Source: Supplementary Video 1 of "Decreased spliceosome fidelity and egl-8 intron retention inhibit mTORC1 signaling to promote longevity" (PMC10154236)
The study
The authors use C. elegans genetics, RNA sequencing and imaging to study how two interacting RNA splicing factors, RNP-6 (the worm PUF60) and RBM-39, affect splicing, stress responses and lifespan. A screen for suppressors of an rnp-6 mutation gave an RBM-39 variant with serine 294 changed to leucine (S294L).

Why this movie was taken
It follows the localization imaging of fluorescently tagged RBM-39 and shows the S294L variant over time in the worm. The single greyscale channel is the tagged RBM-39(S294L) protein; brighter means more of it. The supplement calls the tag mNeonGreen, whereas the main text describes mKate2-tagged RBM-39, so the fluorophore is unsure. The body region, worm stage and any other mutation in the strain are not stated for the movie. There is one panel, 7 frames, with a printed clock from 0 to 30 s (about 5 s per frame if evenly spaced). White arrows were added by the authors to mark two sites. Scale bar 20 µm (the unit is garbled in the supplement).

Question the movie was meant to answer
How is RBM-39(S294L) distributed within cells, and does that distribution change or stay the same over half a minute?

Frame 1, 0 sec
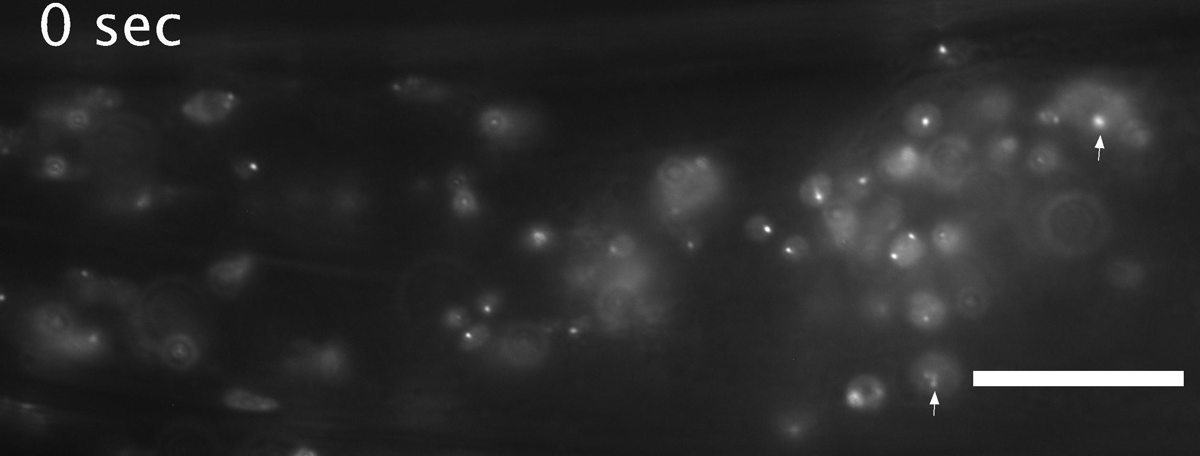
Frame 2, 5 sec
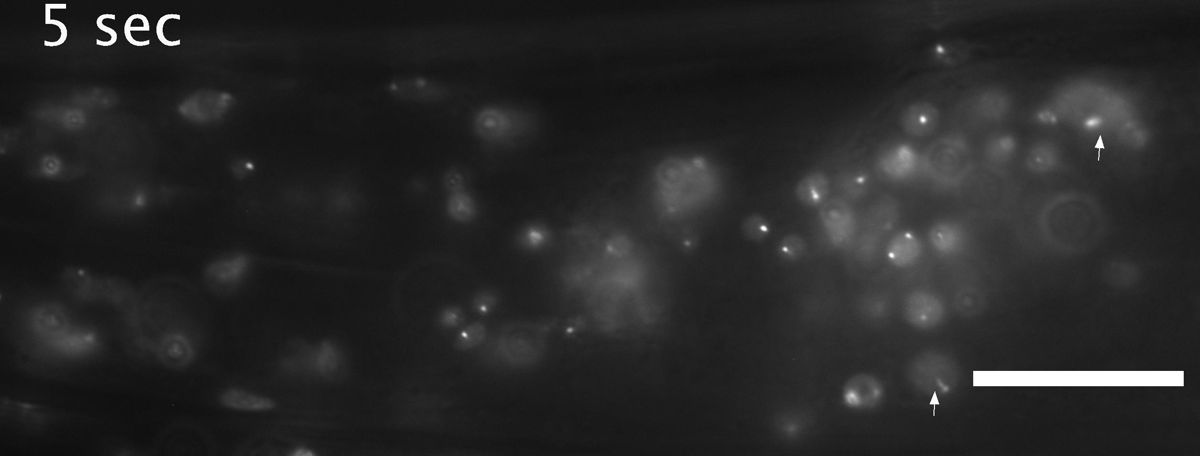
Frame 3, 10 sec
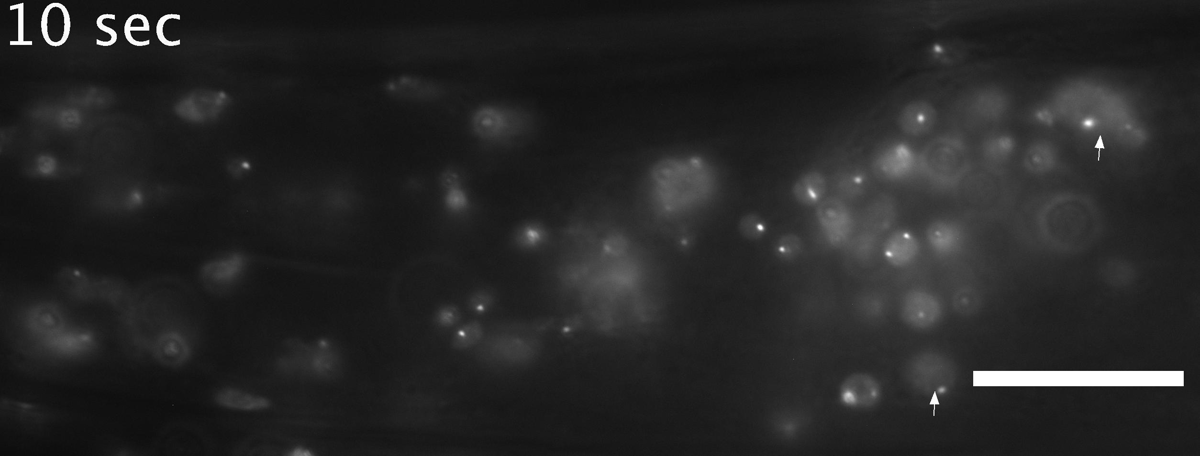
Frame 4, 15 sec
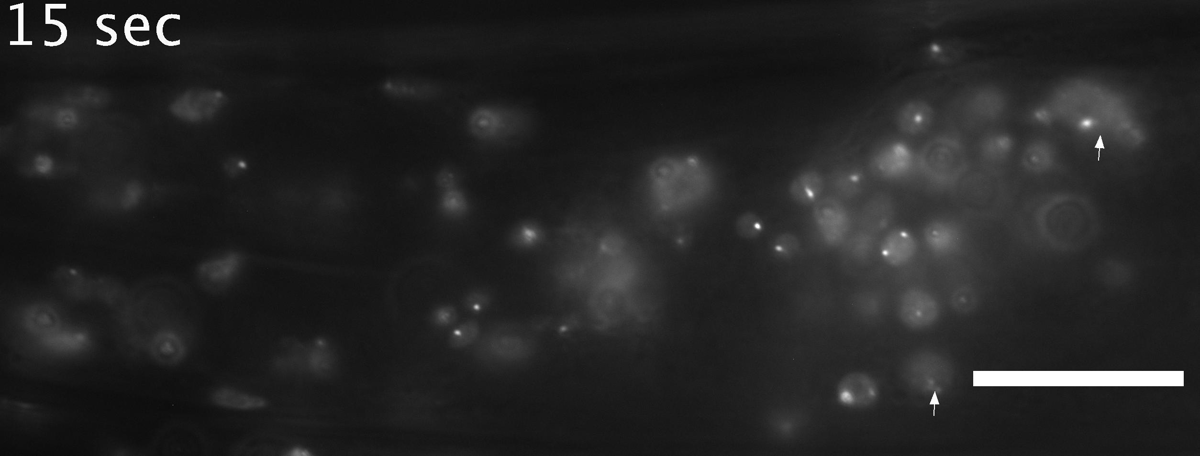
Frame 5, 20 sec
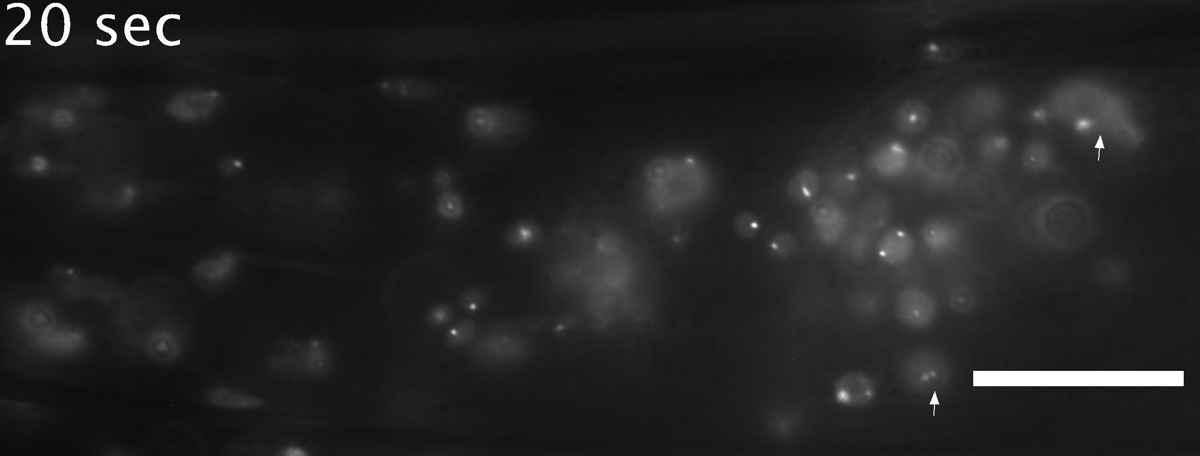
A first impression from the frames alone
Intermittent micrometre-scale motion of RBM-39(S294L) bodies in one nucleus while its neighbour stays still. Seen in frames: the assembly goes from cluster (0 s) to displaced streak (5 s), edge dot (10 s), two faint spots (15 s), inward pair (20 s), dim outer streak (25 s) and blurred spot (30 s). After drift, some intervals show steps of about 1.2-1.6 µm and others almost none. The adjacent nucleus keeps its two foci at nearly the same spacing, so local tissue movement is a poor explanation. The authors' arrows mark this site as dynamic, but the reversals, the pauses and the contrast with a neighbour are not explained by the background. Established knowledge: chromatin-associated bodies are usually confined on this time scale. Inference: these bodies may be untethered, may be moved by rocking or rotating nuclear contents, or may be several bodies crossing the focal plane.

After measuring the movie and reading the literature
One nucleus's splicing-factor bodies jump; neighbours stay still
In the only movie of a worm carrying a mutant splicing factor, the bright bodies over one out-of-focus nucleus rearrange by up to about 1.5 micrometres in five seconds, while none of 41 other patches measured does anything similar; the authors had already put an arrow on this site as dynamic.

Three tests this claim needs cannot be run: depth, a nuclear or chromatin marker, and a wild-type or second animal. What follows concerns one site in one worm.

RBM-39 is a splicing factor that normally fills worm nuclei evenly; the S294L variant gathers into bright puncta. The paper calls these puncta highly dynamic on the strength of a 30-second widefield movie with two arrows. I asked whether the lower arrowed site really rearranges while its neighbour stays still.

It does. The bodies pass from a cluster to a comma-like streak, a compact edge dot, two faint spots, an inward pair and a blur. The worm slides, but the host nucleus keeps its place relative to the neighbour within about 0.2 µm. The shortest links between bodies reach 1.49, 1.41 and 1.05 µm in three of six intervals, against a typical 0.10 µm for tracked foci and for the neighbour's two. Without assigning identities, the host pattern correlates below 0.6 in four of six intervals; none of 41 other patches does so in any interval, the lowest value being 0.82. Reducing the neighbour to host contrast, adding noise and even alternating its blur leaves it at 0.88 or higher.

Several measurements complicate this. The host is out of focus and becomes more so while its bodies are at times sharp, and their total signal rises and falls, so depth changes contribute and some moves may be one body fading as another appears. The pause at 10-15 s is unsafe because the bright dot disappears. A few other foci give single tracker steps of 0.5-0.8 µm, mostly tracking or focus effects on inspection.

The movement is seen; its cause is not. My best reading is several loosely held bodies moving in three dimensions, in or against the nucleus. Simple in-plane rotation is disfavoured (best 0.24-0.43 in five intervals); tumbling, and a cytoplasmic granule passing over the nucleus, remain open.

The authors already marked this event as dynamic, so the core is in the source. Their text, legend, Fig. 2g and Extended Data Fig. 3c,d give no measurement or time course. What is added is only a count: in this field the event is the exception, and even the upper arrowed site largely keeps its pattern (0.92-0.99). The nearest independent paper I opened, PMC535927, reports nuclear bodies hopping between corrals far more slowly in cultured cells. Interest is therefore modest.

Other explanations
1) Fixed bodies at several depths passing through focus: for, growing blur and fluctuating signal; against, steady or alternating synthetic blur of the neighbour does not reproduce it (0.88-0.99), though 2D blur cannot imitate separate bodies at different depths. About 12% as sole cause. 
2) Rotation of nuclear contents: simple in-plane rotation is disfavoured, the best rotation giving only 0.24-0.43 in the first five intervals; tumbling out of plane remains untested, about 12%. 
3) Cytoplasmic vesicle, lysosome or autofluorescent granule over the nucleus: for, the 10 s dot is sharp (sigma 2.4 px) while the nucleus is blurred, and spots reach 0.85-0.88 of its fitted radius; against, Fig. 2g shows S294L clusters at a nuclear margin. No test available; about 25%. 
4) Tissue movement or drift: excluded by the stable offset. 
5) Frame splicing or rescaling: no duplicate frames and smooth intensity decline to 77%. Rivals overlap.

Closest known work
PMC10154236 (source, opened): nearest; the same event, arrowed as highly dynamic. Left as new: only the numbers and that it is the exception in this field of view. PMC535927 (opened, passages): nearest independent paper; nuclear vimentin bodies and beads in human cells show corralled motion with occasional jumps to adjacent corrals; same kind of intermittent motion, but at most 4 µm in 20 min, artificial bodies, far slower. PMC8890396 (opened, passages): cites long-range motion and fusion of mammalian speckles after transcription inhibition; differs in treatment, cells and being a fixed-cell study. PMC6503955 (Kim et al. 2019, that cited study): could not be opened, known by title only, speeds not compared. PMC9221825 (opened by keyword): only a reference list matched; no comparison made. PMC7332298 (opened by keyword): no match for rbm-39 or puncta. PMC13451374 (opened by keyword): uses the rbm-39 allele for splicing; matching passage does not treat puncta motion.

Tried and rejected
Tissue drift: rejected. Low contrast, noise or blur as the reason for low host correlation: rejected by degraded-neighbour controls. Simple in-plane rotation: disfavoured. First host fit used only the lower half of the disc and was replaced. Automatic focus tracking loses fast bodies (window about 0.5 µm) and hops between touching spots, so patch correlation was added. Candidate second movers (464,201), (140,203) and (1056,119) were inspected: shape, focus or merging changes, no comparable rearrangement. The upper arrowed site shifts up to 0.81 µm by the tracker, but its pattern correlates 0.92-0.99 (0.87 minimum in the smaller patch). Directed versus random motion: not testable with seven frames. Inside versus outside the nucleus: not testable in one widefield channel.

